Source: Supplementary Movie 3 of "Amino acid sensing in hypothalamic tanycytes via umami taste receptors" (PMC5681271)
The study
Tanycytes are glial cells lining the wall of the third ventricle of the brain. The authors puff amino acids onto them in acute hypothalamic slices, image calcium and measure ATP, and use drugs and mutant mice to test possible receptors and channels.

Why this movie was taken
It is one of three example recordings, each with a different amino acid; here it is L-alanine. By the methods the slice is from a 13–21-day-old rat, in low-glucose (1 mM) saline. Cells are loaded with the calcium dye Fura-2 (excited at 340 and 380 nm; the 340/380 ratio rises with calcium). The display is in false colour; no colour key is given, nor whether it shows the ratio or one wavelength. Single panel, 60× objective. Puffs come from a pipette about 60 µm from the tanycyte bodies, as a series of 300 ms puffs about one per second (16 puffs; elsewhere called a 30 s period). Alanine dose (5 or 10 mM), puff onset and frame interval are not stated. The scale bar is unlabelled (possibly 20 µm, as in the paper's figure).

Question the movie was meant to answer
Does the calcium signal in tanycytes change when alanine is puffed onto them, and if so, when and in which cells?

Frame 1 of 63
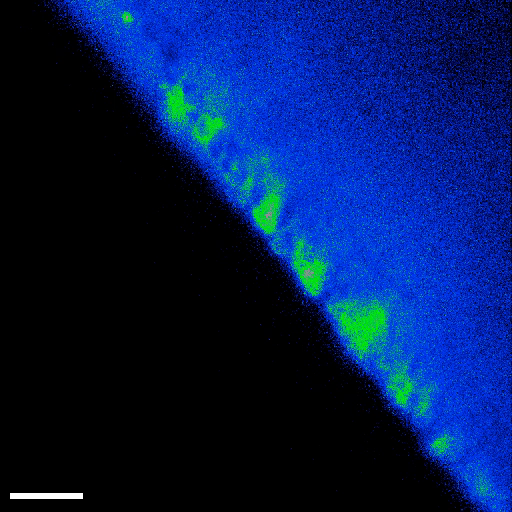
Tanycytes line the wall of the third ventricle, with their bodies facing the cerebrospinal fluid and, as known from other work, a long process running from each into the hypothalamus. This lets them sample the fluid and signal to deeper tissue. Here a row of loaded bodies, some rounded and some tapering inward, borders the signal-free ventricle, while their processes cannot be followed through the diffuse signal of the parenchyma.

Alanine puffed onto the bodies tests whether they sense this amino acid. A receptor coupled to calcium stores could raise cytosolic calcium. So could sodium-coupled uptake, if the sodium load reversed sodium–calcium exchange, as proposed for glucose (PMC3605593). In earlier work on glucose, tanycytes released ATP, which excited them and their neighbours through P2Y1 receptors (PMC5363357), so a response may spread.

The cells are probably at rest, since the first frame should precede the puffs, though the onset is not stated. Two mid-row bodies have the strongest cores and others are faint. This could reflect different resting calcium, but if the display is one wavelength, which the fade into deep tissue suggests, dye loading and focus would explain it equally well. Each cell must therefore be judged against its own baseline, and under 380 nm excitation alone a calcium rise would lower the signal.

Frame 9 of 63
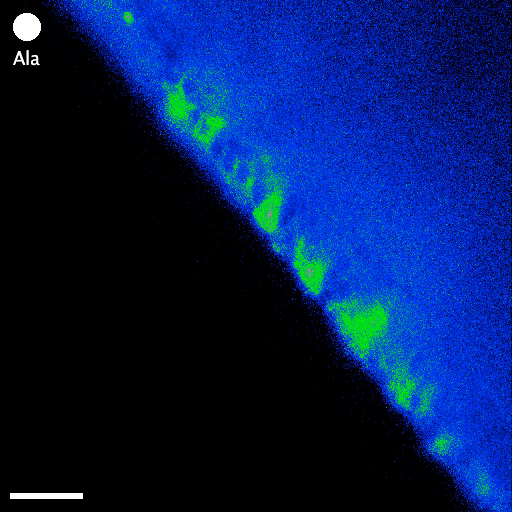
The tanycytes are now being exposed to alanine but have not visibly responded. The Ala marker appears by frame 5 and is still on here, so the first frame was indeed a pre-puff baseline. New images arrive only every fourth frame, so this is the second image under alanine, and the baseline rests on one image. Across onset, each body keeps about its own starting signal: the two mid-row cells hold their strong cores, faint neighbours stay faint, and the row has barely begun to move away from the ventricle.

The jet has therefore not set off a prompt, shared jump, although it could still act mechanically as puffs accumulate. A lag would fit alanine building up at the membrane over successive puffs, or a slow receptor signal. When rat tanycytes were puffed with sweeteners, the direct receptor response also rose slowly and did not need stored calcium; the large, fast part came later and needed ATP (PMC5363357). A short delay here would thus not by itself point to store release or exclude calcium entry, and a small rise could be hidden within a broad colour step.

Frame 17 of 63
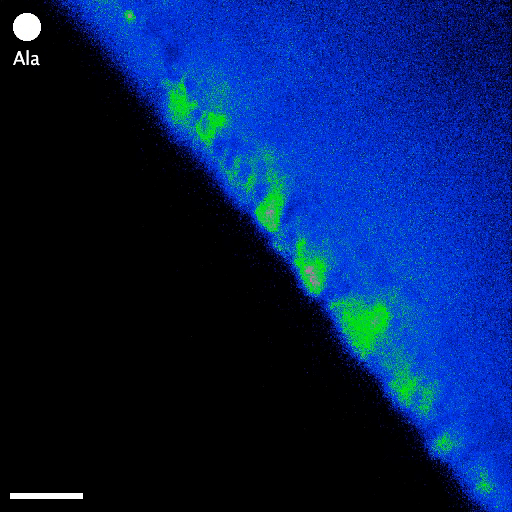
The tanycytes may be starting to respond to alanine, in the fourth image under the marker. Up to frame 14 the bodies stay near baseline. By frame 17 the strong cores of the two mid-row cells have widened, most clearly in the lower one, whose core has about tripled since the start. The broad neighbour beyond it shows only scattered specks of stronger signal, but the faint last body at the far end of the row has also strengthened. Most others change little, so any rise is small, uneven and not confined to the middle.

If this is calcium, and the display rises with calcium, the delay fits either alanine accumulating or a slow direct receptor response, as tanycytes showed to sweeteners (PMC5363357). Cells already near a colour step would cross it first, however, so they need not be the most sensitive. Nothing yet shows spread between neighbours by ATP.

The whole row has also moved away from the ventricle. Slices in the companion lysine and arginine recordings shift during the puffs and move back afterwards, so jet pressure is the likely cause. The parenchyma, even far from the row, is a little stronger too, so focus or a diffuse background rise could contribute; a sustained rise in individual bodies would argue against that.

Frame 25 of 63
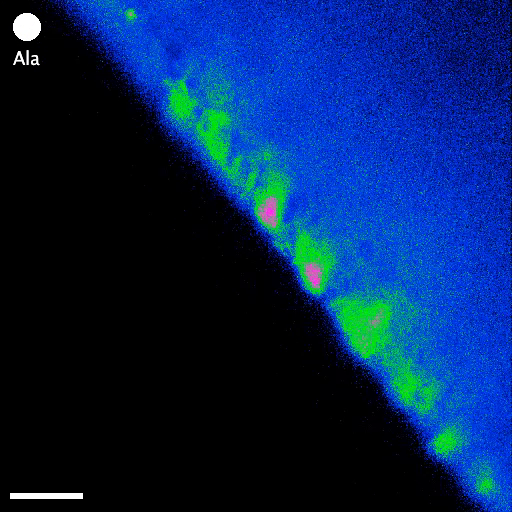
The tanycytes are now responding more clearly while alanine is still marked on, and the response is recruiting more cells. The two mid-row bodies strengthen by frame 21 and climb again by frame 25. In the same image, frame 21, the rounded body far along the wall, beyond the broad neighbour, jumps to a clearly stronger signal, and the end body beyond it rises further. By frame 25 a previously faint body beside the ring-shaped cell has filled in, going from near background to strong within one image, and the broad neighbour has gained a second patch of stronger signal. The first large body on the other side of the ring-shaped cell barely changes.

This sustained, uneven rise favours calcium over a uniform focus change, although the parenchyma also strengthens. The abrupt jumps in single bodies look more like cells firing once they pass a threshold than like gradual uptake, while the mid-row cells climb more gradually; store release triggered by a receptor or by ATP could do this, but calcium entry remains possible.

The early responders are scattered, with weaker cells between them, so this is not a simple cell-to-cell wave from the middle. Released ATP could still skip less sensitive cells, or each cell may be reaching its own threshold for alanine.

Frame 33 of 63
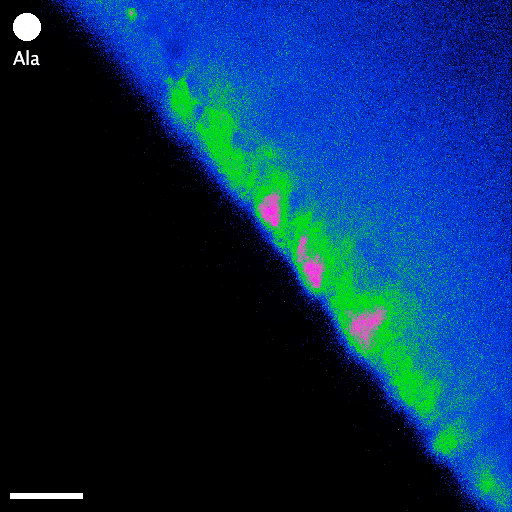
The calcium response, if the display rises with calcium, is now joining up along the middle of the tanycyte row while alanine is still marked on. By frame 29 the broad neighbour's core enlarges; by frame 33 it is much stronger, a second strong patch appears beside the lower mid-row cell's core (perhaps an overlapping cell), and the weak gap between these two cells fills. The ring-shaped cell's hollow and the weaker cells between it and the mid-row pair also fill in. The rounded and end bodies, which rose early, now change little, which argues against a uniform focus change.

The larger recent rise could reflect calcium-induced store release amplifying the signal, or ATP recruiting neighbours. In tanycytes puffed with sweeteners, a slow direct response was followed by a much larger one that travelled along the row and depended on P2Y1 receptors (PMC5363357); a similar second phase here is a guess. Proximity to the pipette could give the same central pattern, and blurred signal from cells out of focus may fill the gaps.

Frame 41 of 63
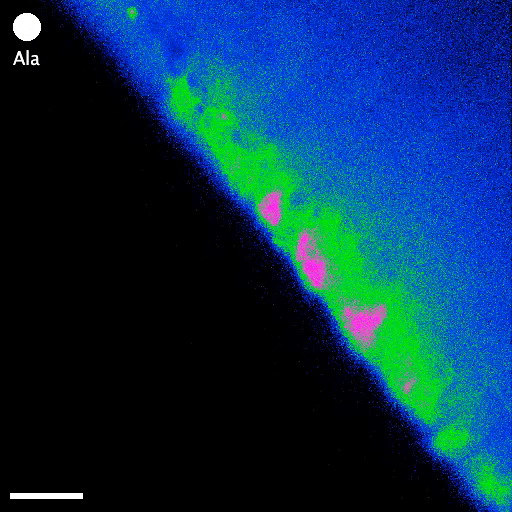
The response is still strengthening along the row and in the tissue just behind it, with alanine marked on, but one cell is already falling. By frame 37 the signal broadens on the parenchymal side of the lower mid-row cell and its neighbour. This could lie in the first stretch of their processes or in deeper bodies, but out-of-focus light from the brighter row would look the same. By frame 41 the broad neighbour's core is larger and stronger, the patch beside the lower mid-row cell has joined that cell's core, and the next body along the wall, whose outline has been growing since frame 25, gains its first strong patch. A tiny one also appears in the rim of the ring-shaped cell.

The upper mid-row cell's core hardly grows, so this early responder may be reaching a plateau, or the colour scale may be saturated. The body beside the ring-shaped cell, which filled in abruptly by frame 25, peaked around frames 29–33 and has begun to weaken by frame 41. Such a transient during continued alanine suggests that its stores ran down, its receptors desensitised or its pumps took over.

The rounded and end bodies enlarge further, weakening the earlier argument against a focus change, though the first large body still changes little. Because those far bodies began to rise early, the pattern is not a simple outward spread. ATP or gap junctions, which couple tanycytes in mice (PMC6275304), could still recruit cells locally.

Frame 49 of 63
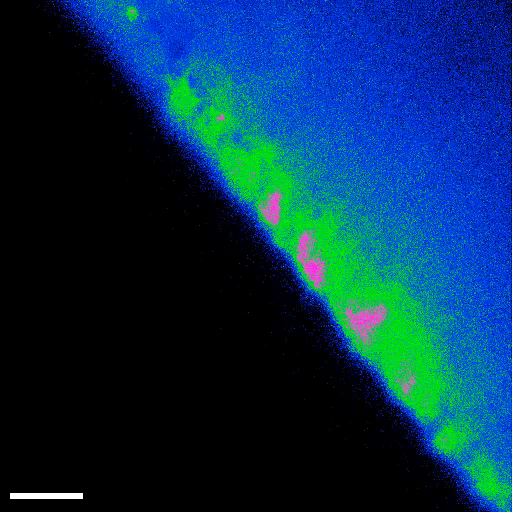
The tanycyte response has peaked and is starting to decline now that the alanine puffs have ended; the Ala marker is gone by frame 45. The row does not switch off at once. At frame 45 the broad neighbour keeps its strong core, the next body along the wall enlarges its new patch, and the rounded body beyond it reaches its strongest signal, while the body beside the ring-shaped cell continues its earlier fall. By frame 49 the cores of the upper and lower mid-row cells and the broad neighbour have narrowed and become patchier, and the newest patch has shrunk too, but the rounded body holds.

If this is calcium, pumps are probably returning it to stores and out of the cells faster than it is released or enters. The late further rise in the outer two bodies could reflect lingering alanine, slow receptor signalling or ATP from neighbours. The signal on the parenchymal side stays broad, so recovery is incomplete.

A fall soon after the stimulus supports a puff-linked response over steady drift. The row has hardly moved back toward its starting position, so the decline is not simply tissue returning to its original place, though a change in focus could contribute to so small a decline.

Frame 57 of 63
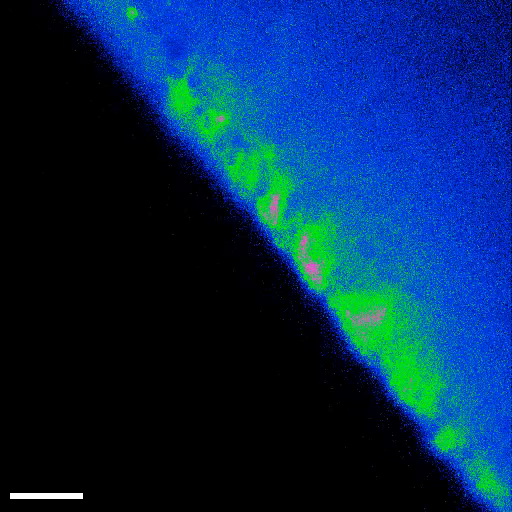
The tanycytes are recovering: with no more alanine arriving, their calcium is probably being cleared throughout the row. By frame 53 the signal on the parenchymal side has retreated, the bridge between the lower mid-row cell and the broad neighbour has thinned, and the late recruit has lost most of its strong patch. By frame 57 the broad neighbour's core is a faint band, the mid-row cores are narrower, the ring-shaped cell's hollow is clear again, and the body beside it has lost most of its signal. The rounded and end bodies shrink as well.

The late recruit loses its strong signal while the early responders keep theirs, as expected if it barely crossed the colour step. Store and plasma-membrane pumps probably outpace release as alanine washes away and any IP3 is degraded. If ATP helped recruit neighbours, it did not sustain the response without alanine; NTPDase2, an ATP-degrading enzyme that tanycytes express (PMC3605593), could limit it.

Only the first large body keeps its signal nearly unchanged, which argues against uniform bleaching, though it lies within a broad colour step. The retreat behind the row could be falling calcium in processes or less blur from the bodies.

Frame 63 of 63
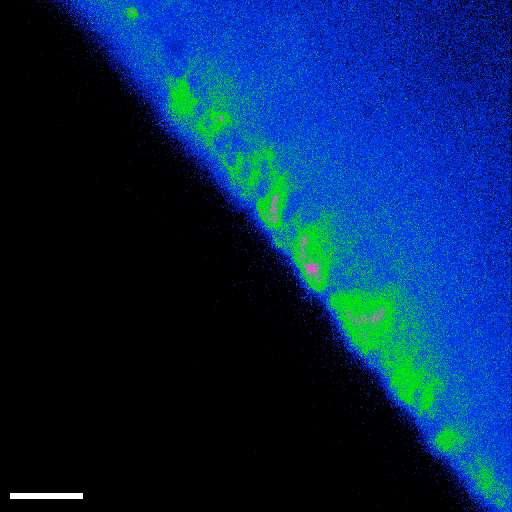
The tanycytes are still recovering when the movie ends, and most remain above their own baseline. The images repeat until a single step at frame 61. There the late recruit loses its last trace of strong signal and its two lobes, separate at the start and perhaps two overlapping cells, can be told apart again, while the weaker cells between the ring-shaped cell and the mid-row pair dim until gaps reopen between them. The lower mid-row cell narrows on its parenchymal side. The body beside the ring-shaped cell is nearly back to its starting signal, but both mid-row cells, the broad neighbour, the late recruit and the rounded body all stay clearly stronger than in the first frame, and so does the parenchyma.

The rise and fall across the exposure, strongest mid-row and weak in the first large body, supports a slow, uneven and at least partly reversible response to the alanine puffs. The fall fits calcium clearance. The remaining signal may be lingering alanine or slow pumping, but the row also stays displaced from its starting position, so a lasting change of focus or background could contribute. Without a ratio scale or a vehicle puff, an effect of the jet remains possible, and the movie cannot identify the receptor or show whether ATP spread the response.

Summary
Tanycytes line the third ventricle with their bodies against the cerebrospinal fluid, placed to detect nutrients and, as known from other work, pass signals inward along their processes. Here alanine puffs appear to raise their calcium slowly and at least partly reversibly, if the display rises with calcium. Frame 1 is the only baseline image. The alanine marker is on by frame 5, yet the cells barely change until frame 17, when the mid-row cores widen, most clearly in the lower cell, and the last body of the row strengthens. By frames 21–25 the rise is clear in the mid-row cells, in the rounded body far along the wall and in a body beside the ring-shaped cell, which fills in abruptly. By frame 33 it joins the middle of the row, and by frame 41 it is strong in the next body along the wall and broad in the tissue behind, while the body beside the ring-shaped cell is already falling. The marker is gone by frame 45, and decline is visible by frame 49. At frame 63 most cells still exceed baseline. In earlier work tanycytes answered sweeteners with a slow direct phase and then a larger, ATP-dependent one that travelled along the row (PMC5363357); alanine may act similarly, but the movie tests neither.

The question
Partly. The tanycyte signal does change with the alanine puffs: it rises during the exposure (clearly in frames 25, 33 and 41) and falls after it (frames 49, 57 and 63). The two mid-row cells and their broad neighbour reach the strongest signal; the ring-shaped cell, the weaker cells beside it, the next body along the wall and the rounded and end bodies also respond. The first large body barely changes, in any frame. Onset is about frame 17, the fourth of ten different images under the marker. If those ten span the 16–30 s of puffing, the delay is very roughly 5–9 s.

A calcium rise is the likeliest reading. Companion recordings with lysine and arginine brighten in the same way, and in the lysine one a glow spreads into the cell-free ventricle, which suggests an intensity image rather than a ratio. Coarse colour steps distort cell-to-cell comparison, and the parenchyma also brightens. The row moves away from the ventricle by about a tenth of the scale bar during the puffs, probably pushed by the jet, and no vehicle puff rules out a mechanical effect. Vehicle puffs gave only small responses in similar slices (PMC5363357).

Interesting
First, the first large body changes little although its neighbour, the ring-shaped cell, fills in by frame 33. It may lack the alanine receptor or transporter, or lie farther from the jet, though the rounded and end bodies at the other end do respond. Its signal also sits within a broad colour step that could hide a rise. Low to moderate confidence. Moving the pipette, puffing ATP as a positive control and then staining for subtype markers would separate these.

Second, the cells do not share one time course. The body beside the ring-shaped cell jumps within one image, by frame 25, and falls from about frame 41 under continued alanine, while others still climb; early responders are scattered along the row. This fits individual thresholds better than a simple wave from the middle. Moderate confidence. Faster ratio imaging, with and without a P2Y1 blocker, would test whether the jumps need ATP.

Third, signal broadens behind the mid-row cells by frame 37 and retreats by frame 53. Calcium may rise in the processes, which could carry the message inward, but blur from the bodies is more likely, since similar glow reaches cell-free fluid in the lysine recording. Low confidence. Confocal or two-photon imaging of a calcium indicator expressed in tanycytes would show it.

Fourth, recovery is incomplete and uneven: at frame 63 the body beside the ring-shaped cell is nearly back, while the mid-row cells, the broad neighbour and the rounded body are not. This could mean slow clearance, lingering alanine or a lasting shift in focus, as the row stays displaced. Low to moderate confidence. Longer ratio recordings with fast washout, and with store pumps blocked, would test it.

